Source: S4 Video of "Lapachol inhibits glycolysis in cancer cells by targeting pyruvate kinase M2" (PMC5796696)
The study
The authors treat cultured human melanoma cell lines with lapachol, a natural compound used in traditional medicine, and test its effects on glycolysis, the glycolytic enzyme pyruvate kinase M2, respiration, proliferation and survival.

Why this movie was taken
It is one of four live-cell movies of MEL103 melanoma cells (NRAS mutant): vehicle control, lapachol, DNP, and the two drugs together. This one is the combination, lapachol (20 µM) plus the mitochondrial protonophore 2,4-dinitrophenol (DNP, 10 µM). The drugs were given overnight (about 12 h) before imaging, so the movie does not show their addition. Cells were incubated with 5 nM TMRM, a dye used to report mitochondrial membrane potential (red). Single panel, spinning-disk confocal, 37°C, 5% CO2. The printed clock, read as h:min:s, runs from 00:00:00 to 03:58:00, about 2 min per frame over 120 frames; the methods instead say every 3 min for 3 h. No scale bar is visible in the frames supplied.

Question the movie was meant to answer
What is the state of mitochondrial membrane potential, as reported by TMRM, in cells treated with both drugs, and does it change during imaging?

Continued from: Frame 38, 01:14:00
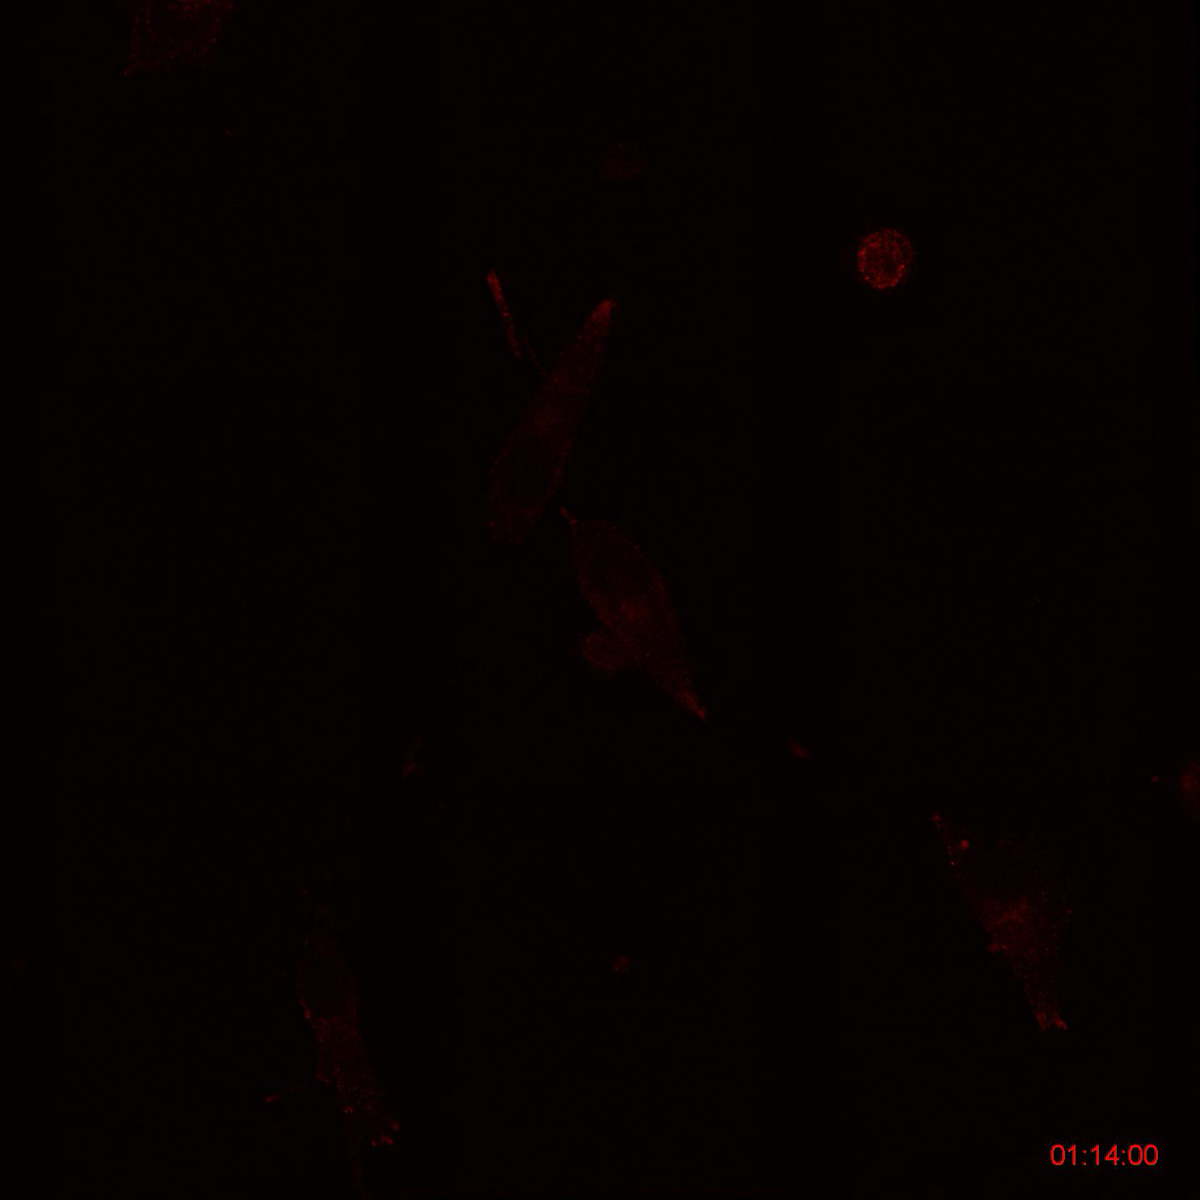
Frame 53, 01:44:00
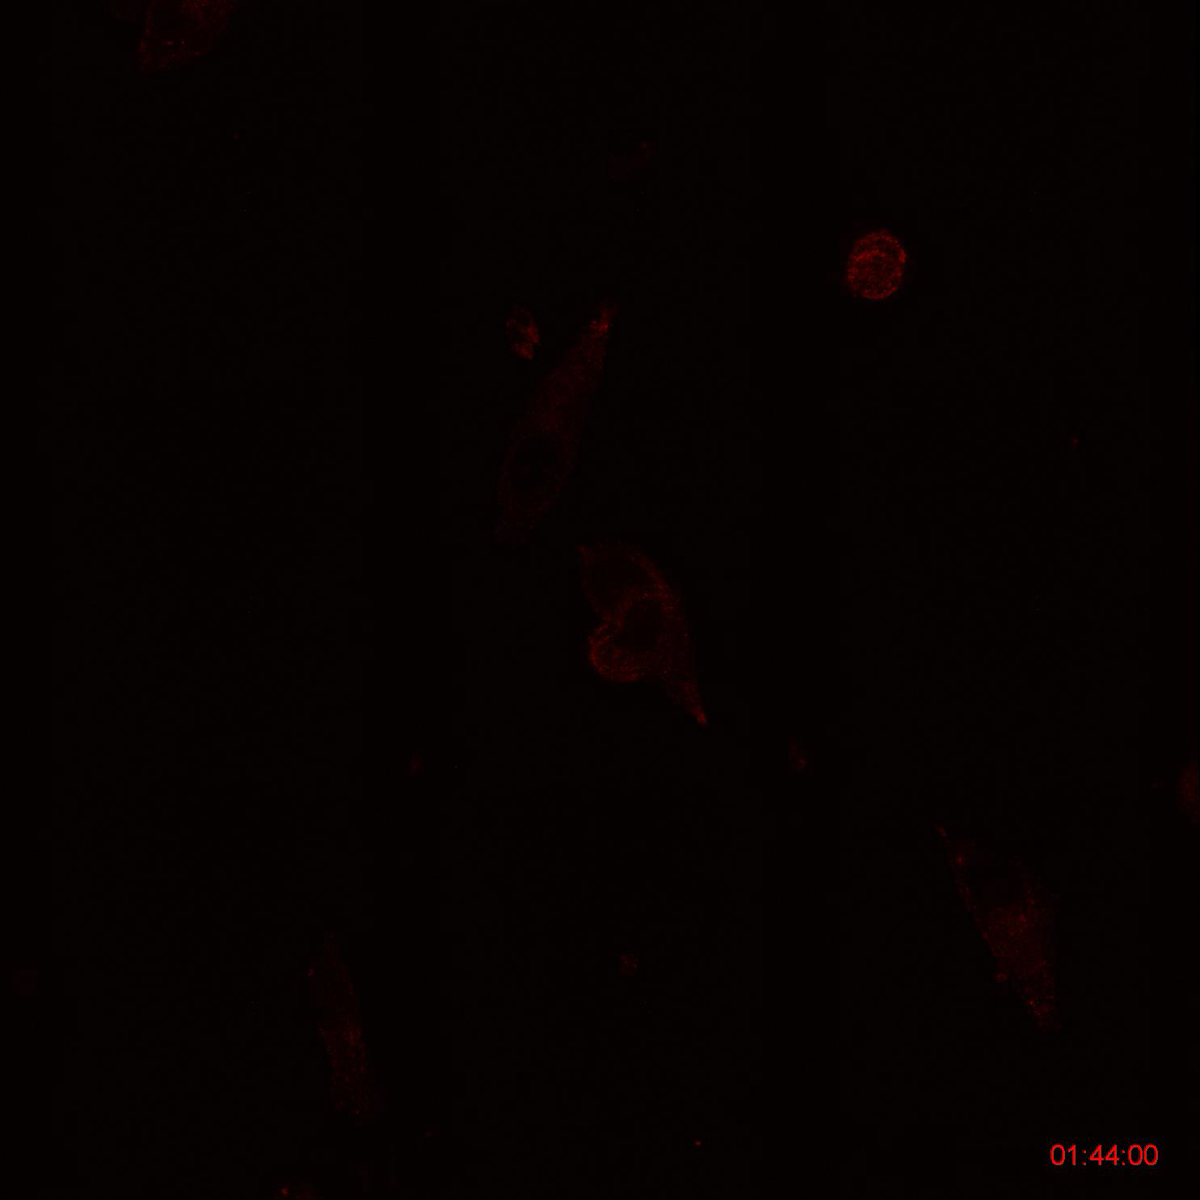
The left arm collapses over half an hour, so the stability I described did not last. It is still long and thin at 80 minutes, then its tip widens and draws toward the upper central cell, leaving a short spindle by 94 minutes and a compact grain-filled clump by 104. Actomyosin contraction after lost adhesion would fit. The clump retains TMRM, but its link to the cell is no longer visible, so it may be a retracted branch, a separate cell or a process left behind.

The lower central cell withdraws its pointed end from its neighbour, opening a gap. The small round cell at its side swells into a curved TMRM-positive rim around a dark area, probably its nucleus or a vacuole, while a second dark oval, probably the lower central cell's own nucleus, lies nearer the gap.

The lower-left cell only partly regains its processes at 80 minutes. From about 86 minutes it fades to a narrow haze and stays so through 104, while the lower-right cell's tips dim. Because the dark nuclear regions become clearer and the isolated round cell stays well labelled, a sustained higher optical section could explain much of this, although local depolarization remains possible.

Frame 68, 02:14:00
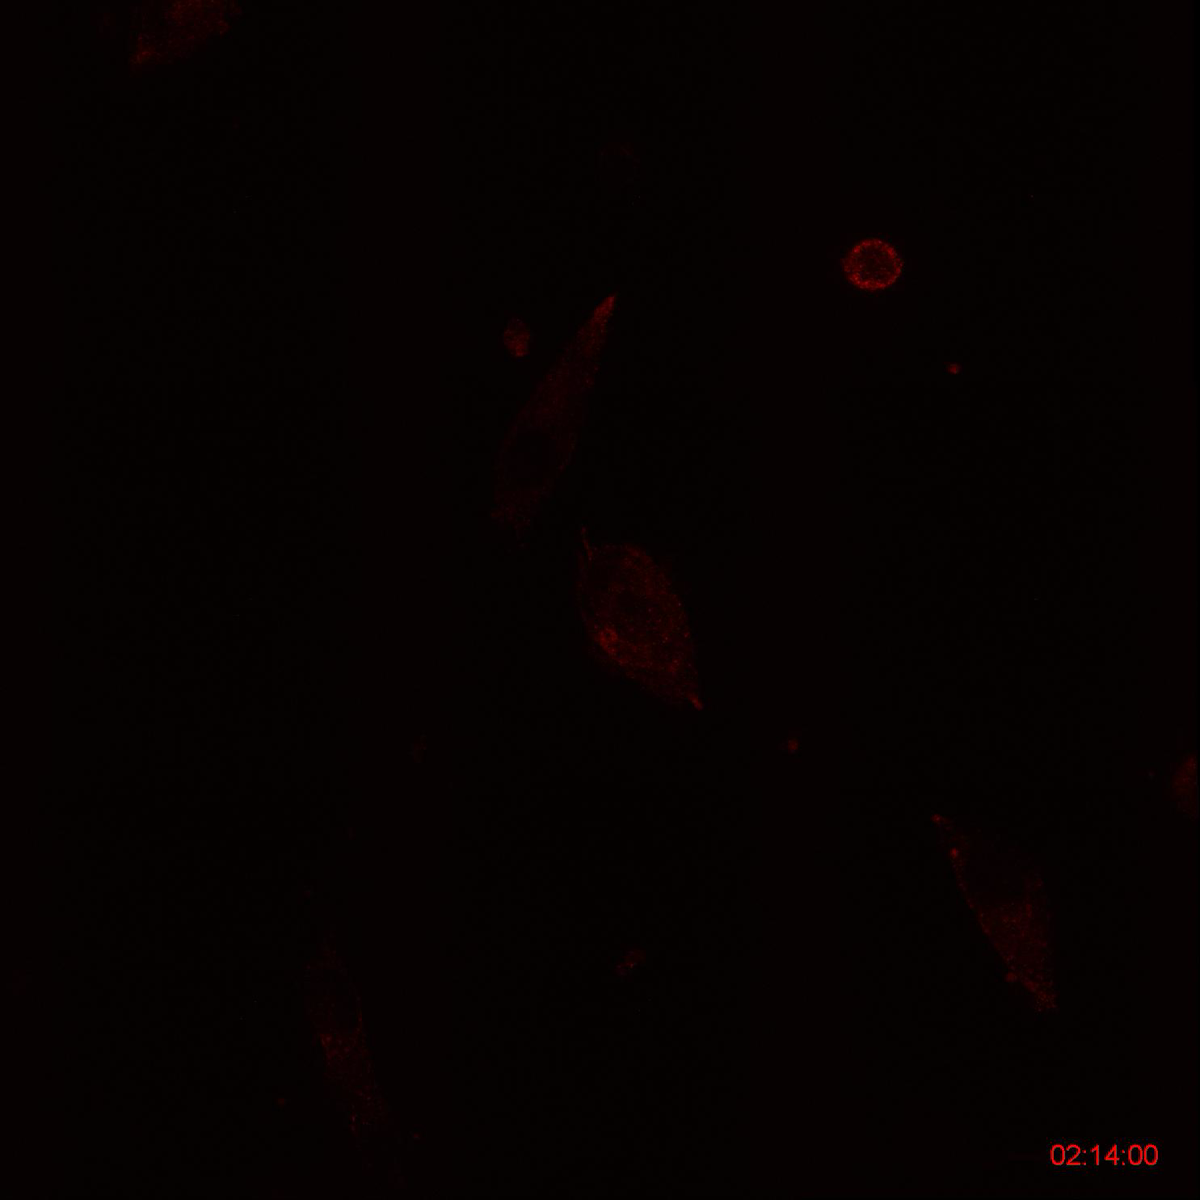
The lower central cell and the small round cell at its side come to share one smooth outline. The small cell's dark centre shifts inward, into the spindle-shaped outline, by 01:46 to 01:50, and the grainy bulge it leaves on the flank sinks in by 02:14, where a small ring of TMRM-positive grains remains. Two dark areas, one near the upper end and one central, can still be made out through 02:12. If both are nuclei, the small cell has probably spread over or under its neighbour rather than being a lobe of it. Engulfment or fusion would look similar and is not shown, and a vacuole could imitate a second nucleus.

The oval outline also extends a thin process toward the upper cell, partly reclosing the gap, so actin-driven protrusion probably continues. The left clump compacts without regrowing its arm. The isolated round cell stays round, its mitochondrial grains forming a ring around a dark centre, probably the nucleus.

Mitochondrial TMRM remains low. The lower-left cell stays a narrow haze and the nuclear regions stay clear throughout, as a continued high section would produce.

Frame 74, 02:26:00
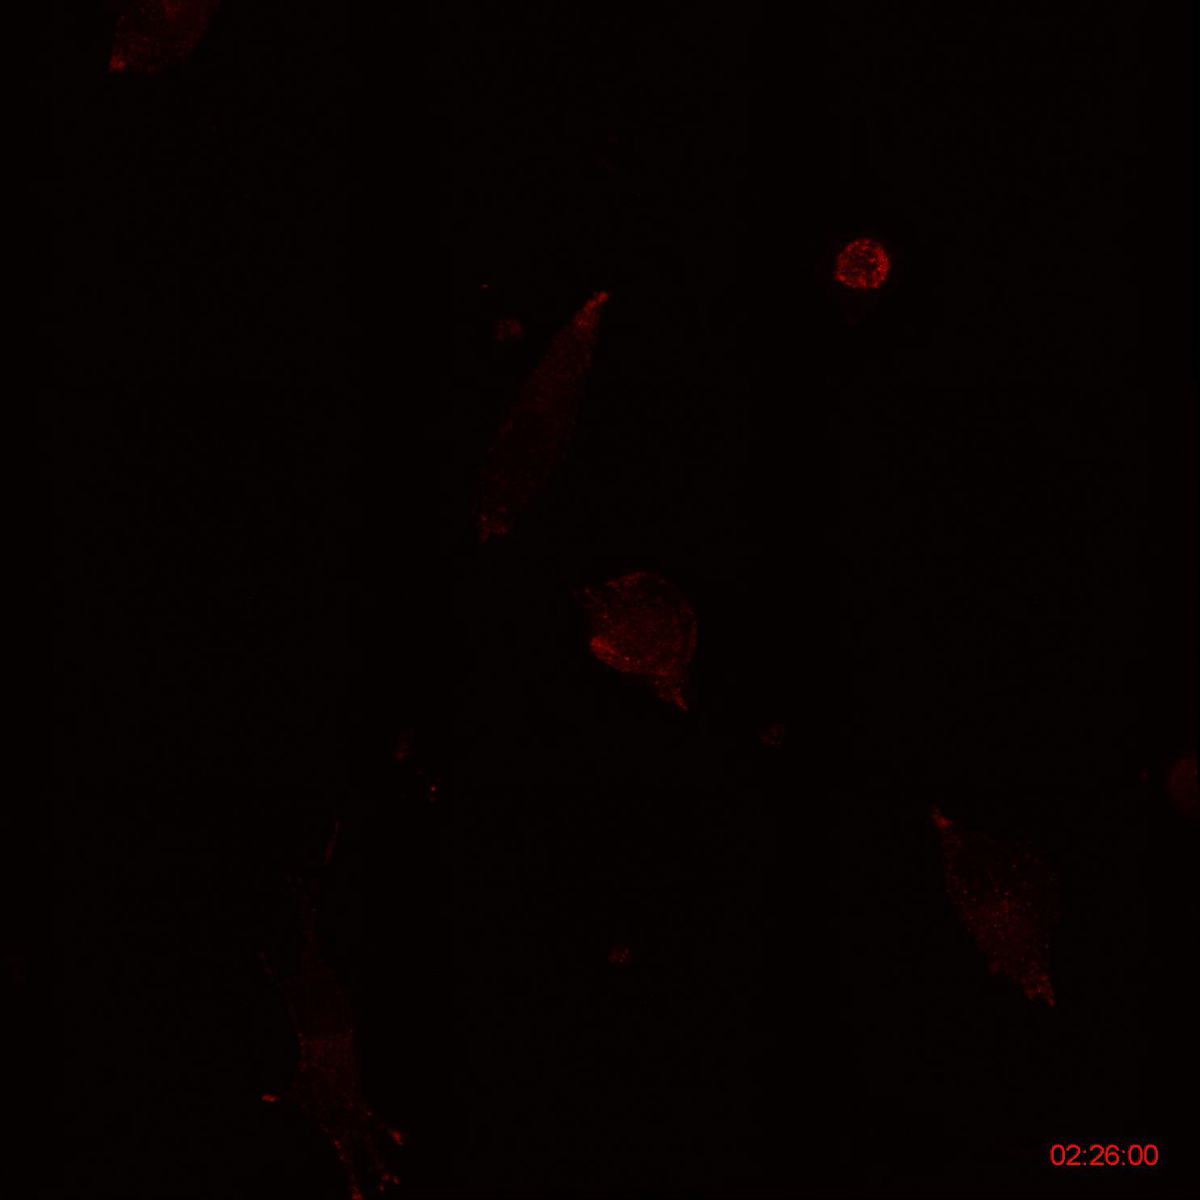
The lower central pair rounds up at the end that faced its upper neighbour, so the reach I reported at 02:14 did not last. Its thin process is gone by 02:16, short points reappear at 02:22 to 02:24, and by 02:26 most of that end is a smooth dome while the opposite tail stays in place. Just before, at 02:22 to 02:24, two dark compartments stand out, each with its own TMRM-positive rim, which favours two cells pressed together over one cell with an absorbed lobe. The former small ring is now a dense patch of TMRM-positive mitochondria along the flank.

At 02:26 the lower-left cell regains its upper process and fingers within two minutes, after an hour as a haze, while the isolated round cell's ring fills with grains and the central cells' nuclear regions fade. That combination supports a lower optical section, not sudden repolarization, and may exaggerate the doming. It also means the lower-left cell had kept its processes and their TMRM.

A small TMRM-positive body swings beneath the round cell, perhaps a tethered fragment or a drifting one. Overall, mitochondrial TMRM stays low.

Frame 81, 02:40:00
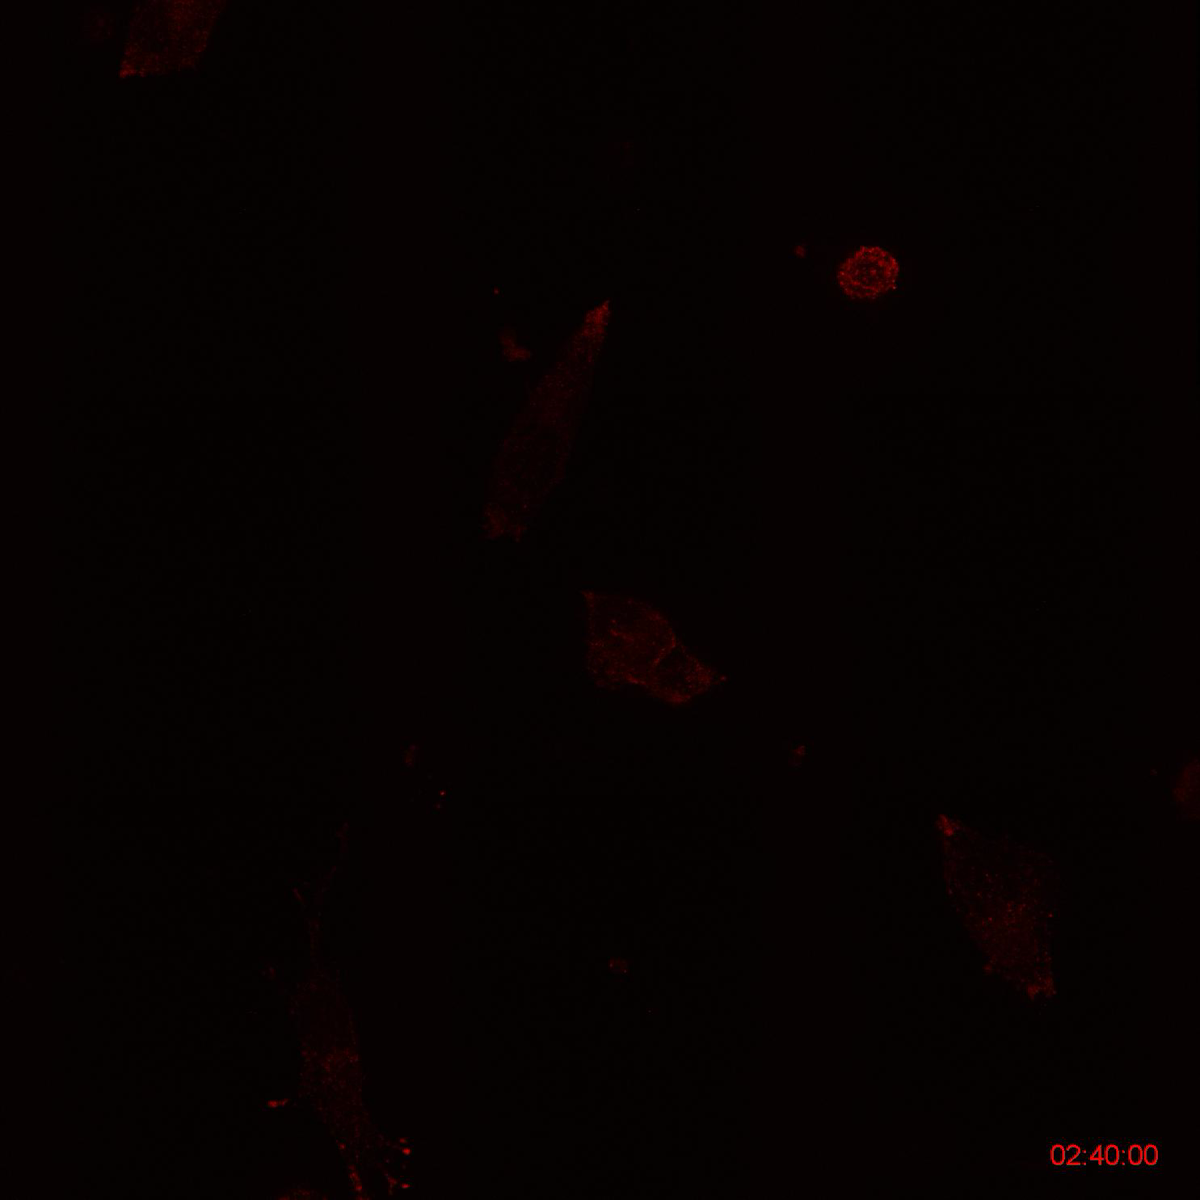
The lower central pair still looks like two bodies pressed together. At 02:28 a rounded, TMRM-rimmed body lies against a spread, crescent-shaped portion, whose pointed tip persists through 02:40. My dome at 02:26 may therefore have been the rounded cell overlying its neighbour. By 02:38 there are two lobes, and at 02:40 a curved TMRM-positive seam separates a larger portion from a smaller one that ends in a point. A deep fold or bleb in one cell, or a late division, could also produce a seam; no mitotic sequence is evident.

The isolated round cell briefly gains a crescent-rimmed lobe at 02:32, gone by 02:36, consistent with a bleb retracting or rolling. Its small satellite lies beneath it at 02:30 but beyond its opposite side at 02:40, so it is loosely tethered or drifting.

The spread cells' mitochondria keep their faint TMRM, so low signal coexists with continued shape change. The cell partly in view at the top edge has brightened gradually, by more than half since the first frames, and the isolated round cell is brighter too. Partial recovery, denser packing or a better-placed section could explain either.

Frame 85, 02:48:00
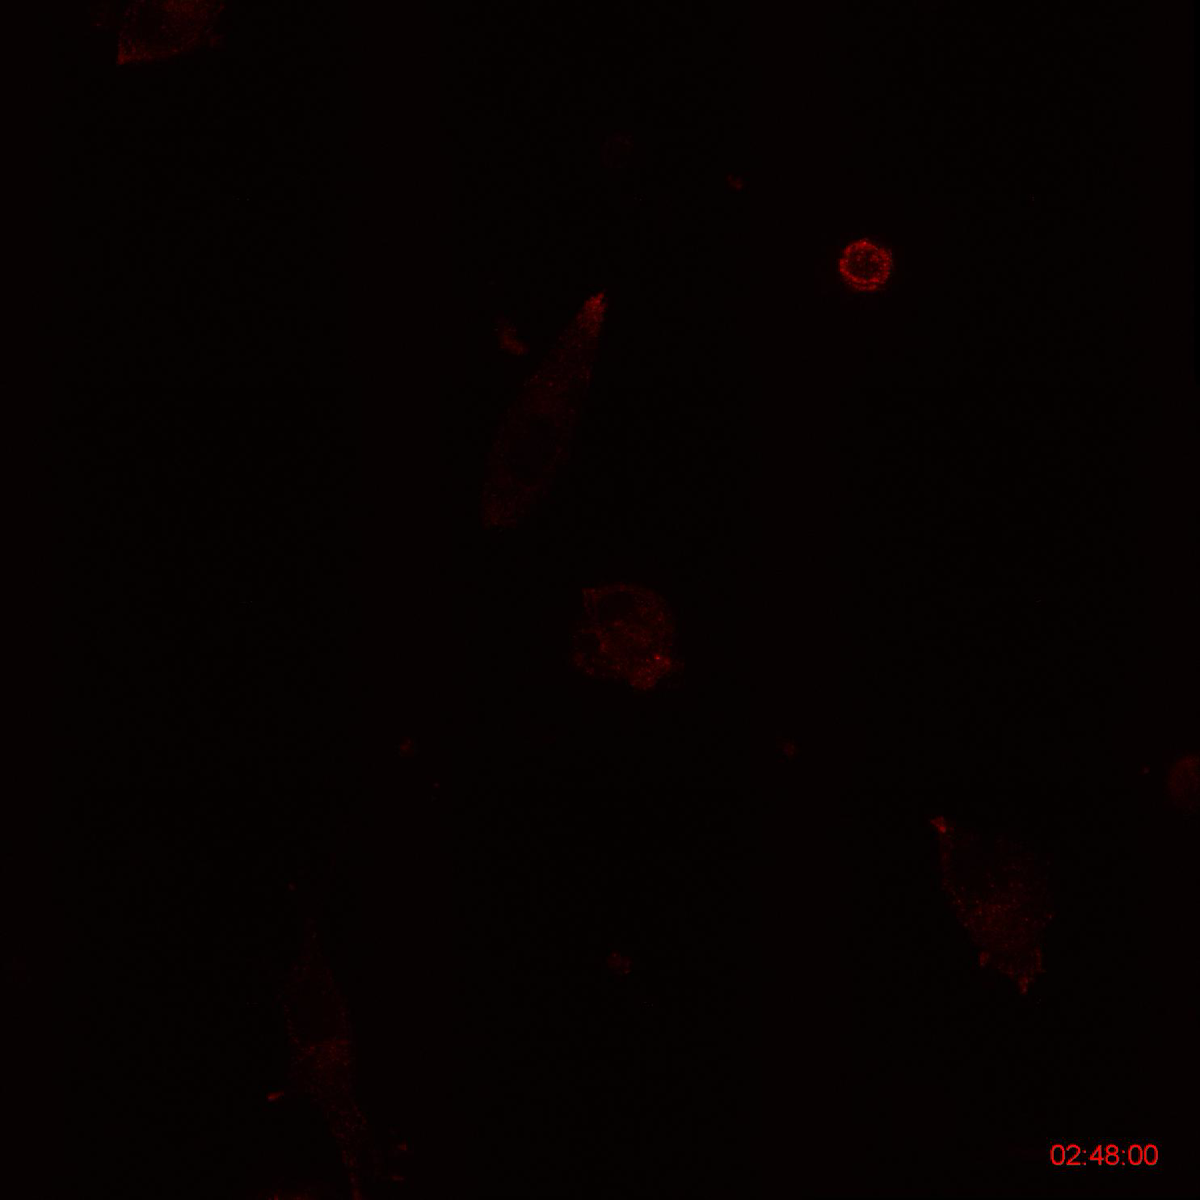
The lower central body pulls in its pointed end and becomes compact and rounded, probably as actomyosin shortens it after that end loses adhesion. Its opposite corner stays nearly in place while the point shortens from 02:42, leaving a grainy, TMRM-positive bulge by 02:48. The seam breaks into several short strands at 02:42, while the lower-left cell's tips are still sharp, so focus alone is a poor explanation. At 02:44 small lobes with dark interiors show on both sides of the body. Blebs or folds could make these, so they leave open whether the seam was a boundary between two cells or a transient furrow in one.

The isolated round cell changes from a grain-filled disc to a mitochondrial ring around a dark centre, as the lower-left processes fade and nuclear regions clear, which fits a higher section. Its small satellite moves steadily away, favouring a drifting fragment over a tethered one.

The round cell's ring and the spindle cell's tip retain TMRM, so the peripheral fading does not show general depolarization.

